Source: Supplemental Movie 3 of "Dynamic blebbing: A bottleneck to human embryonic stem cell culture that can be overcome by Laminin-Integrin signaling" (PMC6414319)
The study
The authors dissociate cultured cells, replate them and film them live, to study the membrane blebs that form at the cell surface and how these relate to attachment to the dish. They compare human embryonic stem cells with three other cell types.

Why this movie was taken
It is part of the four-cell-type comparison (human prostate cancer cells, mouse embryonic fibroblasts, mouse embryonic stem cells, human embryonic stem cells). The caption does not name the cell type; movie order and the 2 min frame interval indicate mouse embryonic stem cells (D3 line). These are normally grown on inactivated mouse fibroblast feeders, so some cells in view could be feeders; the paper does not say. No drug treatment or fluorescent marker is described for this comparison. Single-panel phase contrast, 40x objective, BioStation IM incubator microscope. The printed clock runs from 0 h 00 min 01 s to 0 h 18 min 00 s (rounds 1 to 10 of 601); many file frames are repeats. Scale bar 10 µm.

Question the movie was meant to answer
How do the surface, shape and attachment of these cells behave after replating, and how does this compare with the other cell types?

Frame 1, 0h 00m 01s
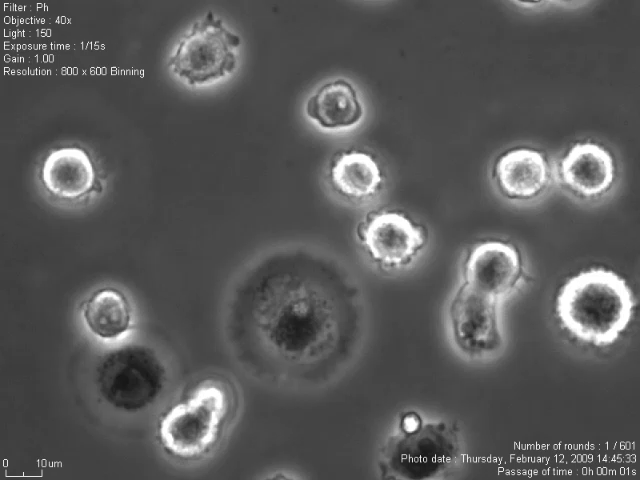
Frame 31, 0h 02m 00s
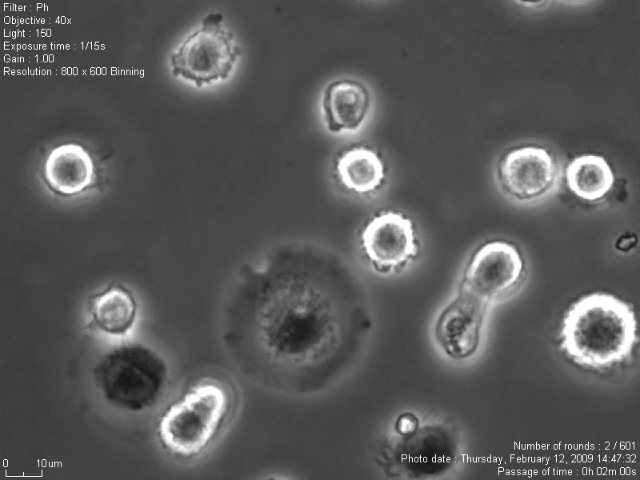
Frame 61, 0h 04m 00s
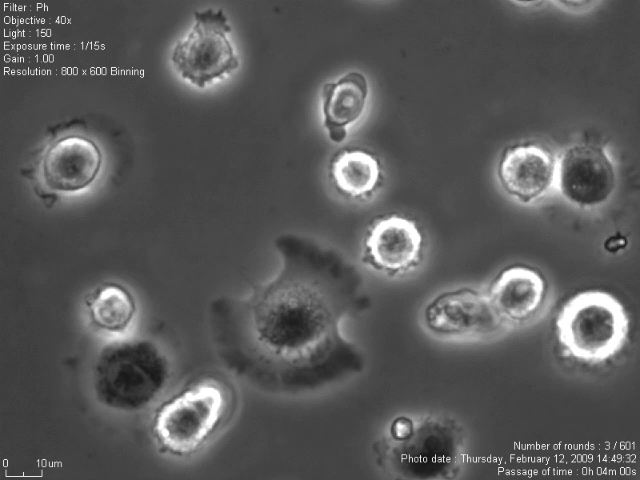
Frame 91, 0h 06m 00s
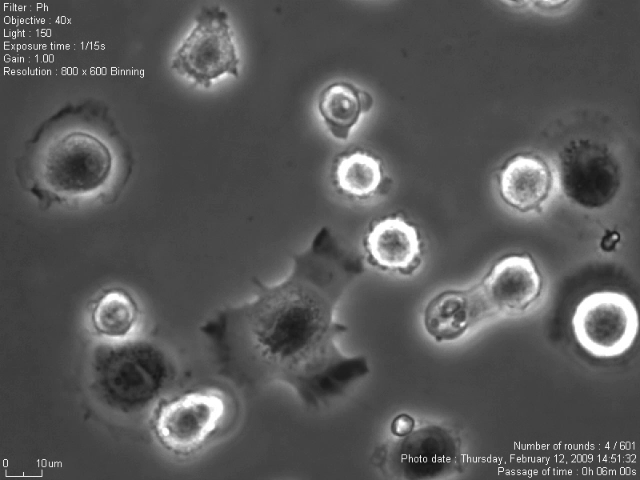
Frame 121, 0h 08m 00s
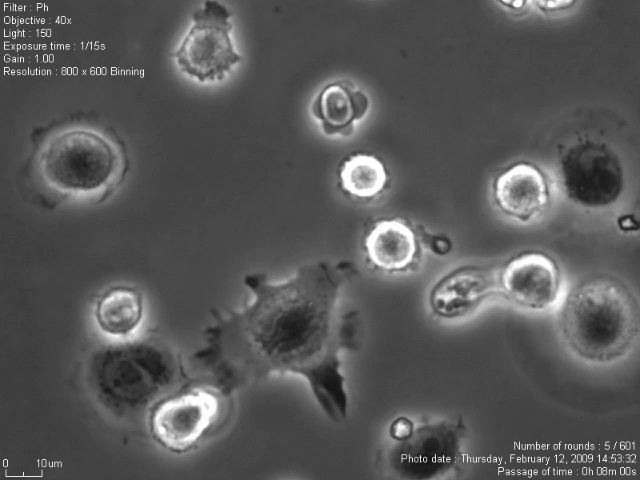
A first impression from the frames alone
The surface smooths just before a cell flattens, as if folds and knobs supply membrane for the lamella. Seen: the large cell has a finely knobbed, crenated margin at 0-2 min, fewer knobs at 4 min and a smooth margin at 6 min. At 6 min a phase-dark skirt is already out, and the cell is flat by 8 min. The outer cell of the round pair is knobbed at 0 min, smoother-bodied with dark flaps at 2 min and dark by 4 min. The central cells that stay round keep or gain knobs through 18 min. Established: in other cell types, surface folds, microvilli and blebs can act as a membrane reserve during spreading. Inference: loss of surface texture may mark commitment to spread, so small blebs could be a reserve that is used up rather than only an alternative to attachment. Only two cells show the order clearly.

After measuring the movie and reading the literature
Some rounded cells smooth out as they spread
Two of three flattening cells lose their bumps in the same two-minute picture in which a thin skirt first shows beneath them, but across three movies only four of ten flattening cells do this and some cells smooth without flattening, and folds as spare membrane for spreading are already known.

Cells taken off a dish round up and their surface becomes bumpy. The claim is that bumps vanish just before a cell flattens, as if spent on the thin spreading sheet.

The smoothing is real in the two named cells, which are two of the three that flatten during this movie. The large edge cell has margin roughness 0.71, 0.80, 0.72 and 0.29 px at 0-6 min; the outer cell of the pair goes from 0.56 to 0.32 px; repeat frames agree within 0.01 px and neighbours stay sharp. In both, skirt or flaps are already out in the first smooth frame. Smoothing precedes flattening of the body but coincides with the lamella. The third cell was already smooth when filming began.

The wider count is against a rule. Over Movies 1-3, four of ten flattening cells smooth first, four do not and two cannot be judged. Of eight sharp roughness drops, two were followed by flattening at the next time point, and four were in cells here that stayed round; with a measure less sensitive to outliers it is one of five. Some drops are partly contour errors. The lower central cell halves its roughness and then regains it. Smoothness is therefore neither necessary nor sufficient, and the idea of commitment is not supported. In human stem cells the paper itself separates the two: an integrin antibody blocks attachment while blebbing still subsides (Fig. 6F-G).

Could bumps pay for the sheet? Visible relief adds 5-6% to the contour, perhaps 10% in area, whereas a full disc to the edge seen at 10 min would need nearly four times the smooth ball's area. This is inference: half the sheet is out of view, and the halo may hide relief. Visible knobs cannot be the main supply; unresolved folds could be. No measurement here tests membrane transfer, tension or cause. Quieting of contractile blebbing on adhesion may fit equally well, halo glare may contribute, and the large cell may be a feeder fibroblast.

The source paper says cells attach and spread when blebbing stops, and Fig. 1F-G plots both for this cell type; it does not discuss reserves or folds. The reserve idea is in print: folds and blebs consumed in spreading epithelial cells, several-fold excess surface in bleb-like protrusions, wrinkles lost in spreading neutrophils. What is left is a few cells with 1-2 min timing: an ordinary and inconsistent example of known biology.

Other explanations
1. Shared cause without transfer (about 25%): adhesion signalling quiets contractile blebbing. For: laminin and blebbistatin lower blebbing and speed attachment, and FAK inhibitor does the opposite. Against it as a tight coupling: alpha-6 integrin antibody nearly abolishes attachment while hESC blebbing still falls (Fig. 6F-G), so loss of large blebs does not by itself mean attachment; that also counts against a commitment marker, though in another cell type and for large blebs. 2. Optical effect as sole cause (about 15%): glare or the body rising hides knobs. For: the halo is saturated (76% of bright pixels at 6 min, 63-69% before) and the body narrows. Against: knobs were visible within an already saturated halo; neighbours stay sharp (lower central 7.09 to 7.53), and the cell's own edge sharpens from 46 to 60. 3. Compression or repeats: rejected (0.01 px). 4. Mixed cell types: the large cell (radius about 10 µm against 6-7 µm) could be a feeder fibroblast; not excluded, and it weakens the comparison with central cells.

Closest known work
Nearest, opened: PMC3728925, MDCK II cells: suspended cells are rougher and blebbed, spreading draws membrane from folds and blebs, and these vanish later. Same idea, with tension and excess area measured; cell type and time course differ. PMC4807848 (opened): rounded CHO cells store on average 3.8 times the needed surface, in bleb-like protrusions; spread cells are smooth; mainly rounding. It cites Erickson & Trinkaus 1976, "Microvilli and blebs as sources of reserve surface membrane during cell spreading" (seen in the reference list only). PMC5575107 (opened): neutrophils lose wrinkles on spreading and phagocytosis; about 150% reserve. PMC4199810 could not be opened. Left as new: at most the 1-2 min timing in a few replated cells of uncertain type.

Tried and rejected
A check mixed up the two central cells; discarded for them. A check used centres 20 px too low for Movies 1-2 and the left cell; redone in a check. The dark-skirt fraction found the 6 min skirt (0.22) but hardly the pair flaps (0.02), so stretched views were used for timing. Focus drift and compression noise rejected. Contours of dim, flattened cells (ring under about 200) were not read as roughness. Testing roughness drops as a predictor of flattening came out against the claim (2 of 8; outlier-resistant 1 of 5), with some contour leakage.

